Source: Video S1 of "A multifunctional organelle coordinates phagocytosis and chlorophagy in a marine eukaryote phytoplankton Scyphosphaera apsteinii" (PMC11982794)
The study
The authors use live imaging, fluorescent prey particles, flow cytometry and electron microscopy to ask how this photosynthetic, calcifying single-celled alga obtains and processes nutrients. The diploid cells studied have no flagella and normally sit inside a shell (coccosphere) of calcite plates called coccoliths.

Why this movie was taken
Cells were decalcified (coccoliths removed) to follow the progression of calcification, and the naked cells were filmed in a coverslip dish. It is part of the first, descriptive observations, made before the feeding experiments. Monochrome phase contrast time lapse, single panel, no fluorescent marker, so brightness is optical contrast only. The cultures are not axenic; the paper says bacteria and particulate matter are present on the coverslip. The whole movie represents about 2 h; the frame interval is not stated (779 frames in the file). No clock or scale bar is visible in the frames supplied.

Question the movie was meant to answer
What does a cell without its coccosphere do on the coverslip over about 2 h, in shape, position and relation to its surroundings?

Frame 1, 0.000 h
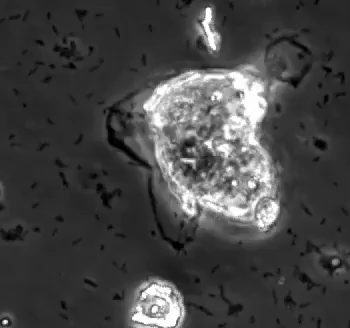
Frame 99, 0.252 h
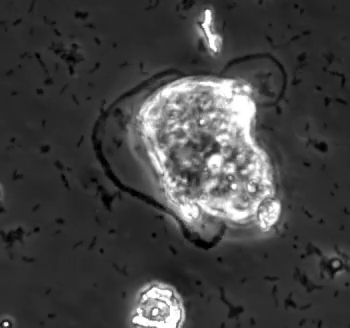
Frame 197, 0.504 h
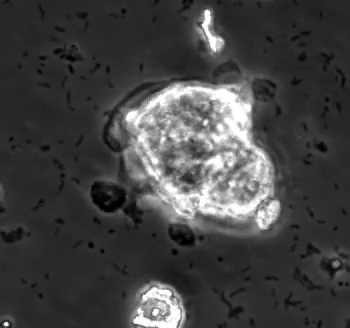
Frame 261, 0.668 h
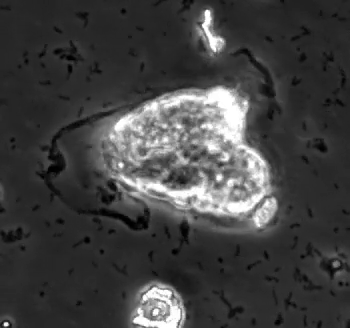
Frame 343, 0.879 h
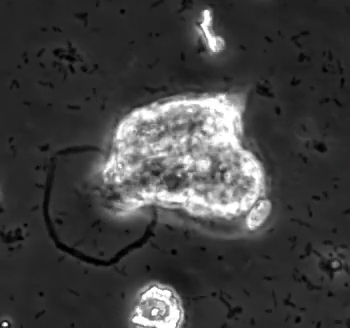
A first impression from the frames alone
A non-flagellate calcifying alga without its shell behaves like an adherent amoeba. Seen: the cell repeatedly spreads broad, thin, phase-dark-rimmed pseudopods, changes their shape within minutes, and sends granular cytoplasm into some of them (1.13-1.20 h, 1.65-1.78 h). It ends only modestly displaced. Known: this diploid stage lacks flagella and normally sits inside a coccosphere, so it would be expected to be rounded and passive. Inference: a full protrusion, adhesion and contraction system is present. It could serve prey capture, substrate contact or shell rebuilding. One cell cannot show whether decalcification triggers or only reveals it.

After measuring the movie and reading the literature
Shell-less alga crawls like an amoeba
One plankton alga stripped of its chalk shell spread and retracted thin sheets over glass and twice poured its cell contents after them, which is what the authors made the movie to show.

The evidence is one filmed naked cell, and the tests that would establish mechanism or generality (actin or myosin inhibition, adhesion imaging, many cells) cannot be run here. Within that limit the first reader described the cell correctly, but this is the movie's published message.

The Scyphosphaera cell lies on a bacteria-strewn coverslip and pushes out broad, flat sheets with dark, thickened margins. A peripheral protrusion is present in 32 of 32 sampled frames up to 685, an open sheet in about 29. Kymographs show rims advancing and collapsing, against a stationary background. Clean stretches of rim advance at about 0.3-0.5 um/min, with a scale inferred from Fig. 1b. The granular body follows in two large surges, at about 1.18 and 1.76 h; in the first hour sheets formed without a surge above threshold. Net displacement is about 7.5 um, some 0.4 cell width. A small brightness step at frames 371-373 does not interrupt the cell. After the quoted range the cell retracts and rounds up within about two minutes, leaving strands; 0 of 8 later sampled frames show a spread sheet.

'Behaves like an adherent amoeba' is supported for this cell. 'A full protrusion, adhesion and contraction system' is inferred. It should not be widened to naked cells in general: of five decalcified, unfixed-looking cells in the figures viewed, two are spread and three are round, although stills can miss thin or intermittent sheets.

Whether shell removal triggers or reveals the behaviour is only partly answered. In Video S2 one calcified cell extends small, restless protrusions through a gap between coccoliths, so protrusion as such does not need decalcification. Large spreading was seen only in naked cells, and injury may contribute, though Fig. 1c's legend describes a naked cell moving with newly secreted coccoliths.

Function stays open. The supplement says the cell 'appears to ingest bacteria'. My particle count did not show clearing: 33 to 46 in swept areas, 28 to 25 elsewhere. It lacked a positive control, so ingestion is not excluded.

The source states the finding outright: lamellipodia used to move across a dish, and a figure titled 'Amoeboid behavior' whose panel b is frame 1 of this movie. The nearest separate paper opened reports a bacteria-induced amoeboid phase in haploid Gephyrocapsa, not in its diploids. Actin dependence of coccolith secretion is known in decalcified Coccolithus. What is left is measurement from one cell, so I score it low.

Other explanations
1. Injury or stress response to decalcification. For: wide spreading seen only in naked cells; 3 of 5 naked cells in stills are round, so spreading is not automatic; this cell rounds up at the end. Against: protrusions on a calcified cell; Fig. 1c legend describes a naked cell moving with two newly secreted coccoliths. About 10% as main cause; a contribution cannot be excluded.
2. Pressure-driven blebs. For: isolated rounded dark pads at 0.45-0.55 h and crumpled pads at 287-315. Against: most are flat, broad, thick-rimmed, slow (0.3-0.5 um/min) and leave strands. About 4%; mixed modes possible.
3. A foreign amoeba or passive film. Against: sheets are continuous with the cell and its contents follow them. Under 1%.
4. Drift, focus or splice. Against: stable background; the one discontinuity is small. Under 1%.
Function (prey capture, substrate contact, shell rebuilding) is a separate question, not decided by this movie.

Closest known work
PMC11982794 (source; keyword passages, Figs 1, 4, 5, 8 and supplement, not the whole text): same movie and same conclusion; it adds a prey-capture reading and does not, in what I read, quantify sheets.
PMC12383271 (opened, keyword passages), nearest separate paper: bacteria induce an amoeboid phase in haploid Gephyrocapsa. Different: haploid, elongated 'wriggling' cells; none in diploid G. huxleyi; amoeboid cells lack acidic phagocytic compartments.
PMC5684398 (opened, keyword passages): latrunculin B blocks coccolith exocytosis in decalcified Coccolithus braarudii; the keyword search showed no pseudopods or crawling.
PMC13493860 (opened, keyword search only): decalcified C. braarudii with bacteria; no match for amoeboid or pseudopod terms.
PMC2668753 (search abstract only): ordered pseudopodia in Dictyostelium.
Left as new: only measurements on one cell.

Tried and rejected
Bacterial removal: settled dark particles, start to end, 33 to 46 in swept and 28 to 25 in unswept background; 17/33 and 12/28 starting spots matched at the end, shifted nulls 8 and 2. This goes against clearing by the sheets, but without a positive control it does not exclude ingestion.
Generality to naked cells: 3 of 5 in stills are round, so not claimed.
Repeated surges all along the movie: not supported; two large ones, none at threshold before 1.18 h.
Rim tracking failed on parts of lines WSW and SSW, locking on to stationary bacteria; only readings consistent with kymographs are quoted.
Death as the cause of final rounding: not shown. Interior change stays high (15.2 late, 11.5 early, background 1.5), though rounding and phase halo contribute.

